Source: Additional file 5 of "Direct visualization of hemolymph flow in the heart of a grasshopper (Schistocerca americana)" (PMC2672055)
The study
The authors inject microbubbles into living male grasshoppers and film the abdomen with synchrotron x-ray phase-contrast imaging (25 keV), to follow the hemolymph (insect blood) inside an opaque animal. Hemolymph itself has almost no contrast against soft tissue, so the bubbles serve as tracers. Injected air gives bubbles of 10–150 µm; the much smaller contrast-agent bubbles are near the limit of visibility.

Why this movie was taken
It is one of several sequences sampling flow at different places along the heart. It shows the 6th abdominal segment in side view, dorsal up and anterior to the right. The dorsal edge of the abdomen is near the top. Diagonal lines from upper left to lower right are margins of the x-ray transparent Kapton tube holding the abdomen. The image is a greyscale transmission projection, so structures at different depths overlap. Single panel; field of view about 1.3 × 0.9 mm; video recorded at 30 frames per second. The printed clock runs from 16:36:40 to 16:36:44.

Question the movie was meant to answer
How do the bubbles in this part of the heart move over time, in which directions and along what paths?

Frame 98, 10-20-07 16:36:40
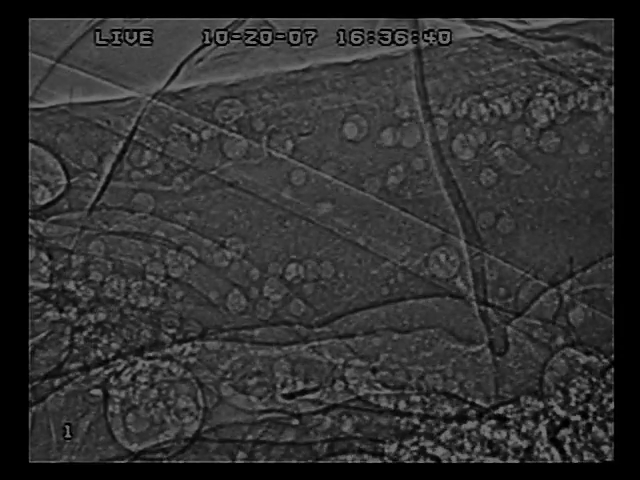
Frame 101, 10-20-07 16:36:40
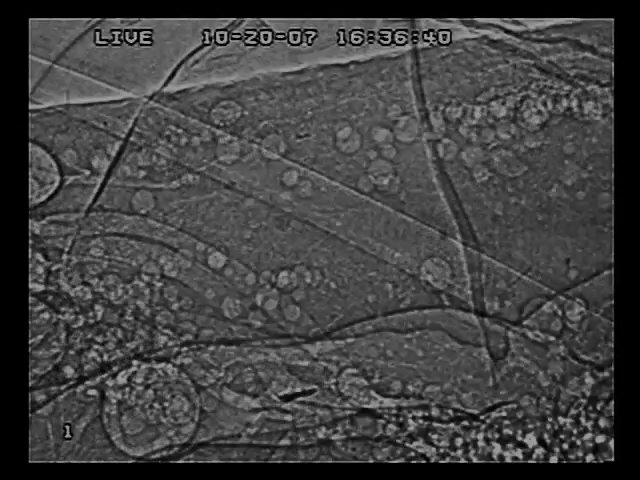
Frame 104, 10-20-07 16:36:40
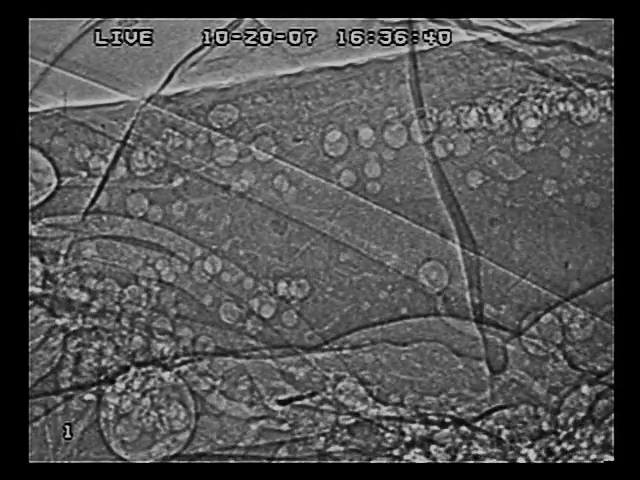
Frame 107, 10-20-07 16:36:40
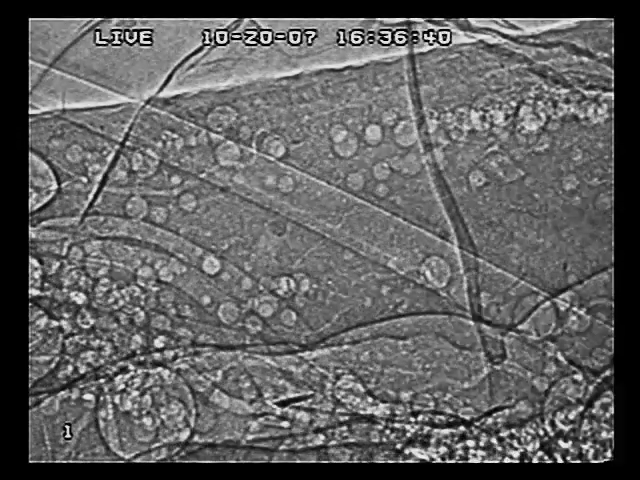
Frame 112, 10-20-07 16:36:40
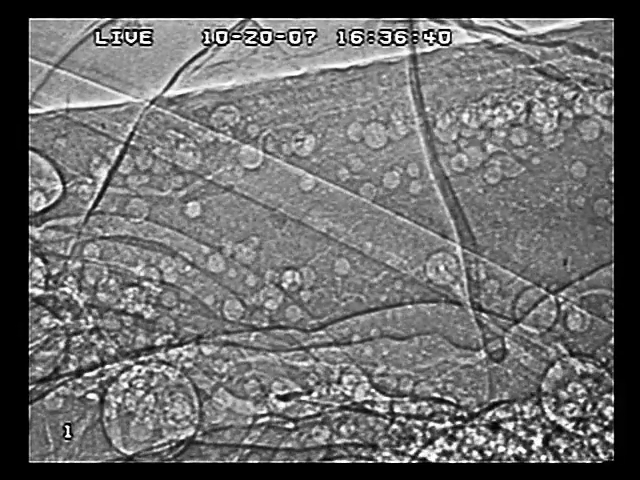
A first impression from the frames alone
The abrupt visceral and bubble switching may alternate long and short cycles instead of keeping one steady beat. Seen: the rounded granular profile toggles between 'in view' and 'withdrawn', and from the third exit on, bubbles below the row usually arrive as it withdraws and leave as it returns. In the sampled frames it withdraws between 98-101, 112-115, 139-142, 157-162, 183-186 and 201-204. The successive intervals are roughly 14, 27, 18, 26 and 17 frames (about 0.5, 0.9, 0.6, 0.9 and 0.6 s). The long-short difference exceeds the sampling gaps of about 2-5 frames. The returns (about 104, 128, 151, 174 and 194) look more even. Inference: the mean of about 0.7 s in the summary may hide alternation. This could be paired beats, every second abdominal stroke being stronger, or two rhythms (heart and ventilation) interfering. With five intervals it remains a hypothesis.

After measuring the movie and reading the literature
Gut-level beats alternate, but probably by chance
In four seconds of x-ray film of one grasshopper, all five intervals between jerks of the tissue below the heart follow a short-long-short-long-short order, but five intervals cannot separate real alternation from an irregular beat riding on a slower abdominal movement, and two longer films of the same study show no alternation overall.

The test that would settle this, a much longer recording with heart and ventilation signals, cannot be run here. The film shows the dorsal sixth abdominal segment of one living grasshopper: a row of bubbles near the dorsal margin, more bubbles below it, and granular tissue entering from the lower right. The first reader noted that this tissue withdraws and returns, with withdrawals at alternately short and long intervals.

The timing is real. Only frames 92-210 are independent; the rest is titles and a slowed replay. I tracked the granular tissue in every frame and subtracted the motion of the surrounding body. Six withdrawals, at frames 101, 117, 140, 160, 185 and 203, give five intervals: 16, 23, 20, 25 and 18 frames. The order survives every resampling, with a smaller contrast than the reader had. The bursts were windowed by hand and are not all in the same direction. Bubble movement below the row is tied to the visceral movement (r = -0.71), and bubbles are more numerous there during withdrawal, mainly after frame 138.

What the order means is undecided. Five random intervals alternate 27% of the time; a steady clock with jitter does so 35% of the time. The permutation value is 0.10, the lowest possible with so few intervals. Later returns are nearly even. Two longer films of the third segment, with eight and seventeen intervals, show no alternation overall (p 0.29 and 0.91), though the first four intervals of one run long-short-long-short. The film of the same segment five minutes later offers two intervals. On the other side, bubble flow repeats better at 44 frames than at 22, as alternation would predict.

Two rhythms are present. The abdomen shifts to and fro about every 37 frames (1.2 s), whereas visceral motion relative to the body recurs at about 22. A slower body rhythm also appears in two other movies. No locking of withdrawals to the abdominal stroke was detected, but six events have little power. That the stroke stretches or shortens beats, and that one rhythm is cardiac and the other ventilatory, is untested.

The source paper already holds the ordinary part: flow repetitive but not strictly periodic, unequal heart beats in Figure 2, and a tracheal rhythm not phase locked to them in Figure 3. It does not measure visceral intervals here. I found no report of period-two alternation in a grasshopper; related work describes superposed or coordinated heart and abdominal rhythms in other insects.

The alternation is therefore an accurate reading of five intervals and an untested hypothesis as biology. An irregular beat, perhaps shaped by a slower abdominal stroke, is enough to explain it.

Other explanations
(a) Interference of two rhythms near 2:1 (37/20.5 = 1.8), giving transient quasi-alternation: about 22%. For: two rhythms measured; ratio about 1.8 in S5 and S7; long intervals start mid-cycle. Against: no phase locking detected; permutation p 0.10. It would drift out of alternation within several beats. (b) Genuine period-two alternation or paired beats: about 8%. For: order kept in 400 of 400 resamplings; bubble-flow autocorrelation higher at lag 44 than 22; visceral peak marginally higher at 43 than 22 (0.44 vs 0.40). Against: later returns nearly even; 0 of 2 testable movies alternate: S4 odd-even difference 3.5 frames, p 0.29, lag-1 r +0.42; S2 0.5 frame, p 0.91, lag-1 r +0.14. These are another segment, and S2 was filmed the next day, so they do not exclude alternation in this animal at this moment. (c) Artefact of projection or the field edge: about 5%. The tissue climbs and drifts, so the lab-frame profile mixes body shift with visceral motion and the measured part differs between beats. Against: withdrawals remain after body subtraction; no repeated or dropped frames seen in frames 92-210.

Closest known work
Nearest: PMC2672055 (source, opened): same study; irregular heartbeat and an unlocked respiratory rhythm already shown. What is left as new is only the measured visceral intervals of this movie and their unproved order. PMC10036482 (passages read): Schistocerca americana dorsal-vessel pulses 2.1 Hz, wing return conduit 0.64 Hz, wing-hinge pulsation irregular and subject to air-sac respiration; same species, but no alternating intervals in the passages read and no abdominal viscera. PMC6465363 (passages read): beetle hemolymph pressure, small peaks attributed to heartbeat, several abdominal movement types giving different pressure pulses; same idea of superposed rhythms, different insect. PMC2944847 (passages read): mosquito ventral abdominal contractions at 1.98 Hz in bouts, coordinated with anterograde heart periods; alternation not described in the passages read. Six word-matching searches gave no paper on period-two alternation in a grasshopper; that is weak evidence of absence.

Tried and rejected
Fixed-template tracking lost lock as tissue changed shape, so it was replaced by frame-to-frame grid tracking. Speckle intensity and the threshold edge of the granular mass, the signal the reader proposed, were too noisy for timing. LoG blob count was saturated by background texture; a matched-disk count was better but still noisy. The S2 granular-edge threshold misfired, so the landmark track was used for beats; it includes whole-body motion. The slow replay was rejected as an independent repeat. The second pass of S7 served only as a check of the tracker. Not done: measuring S3 and S6; a long recording.

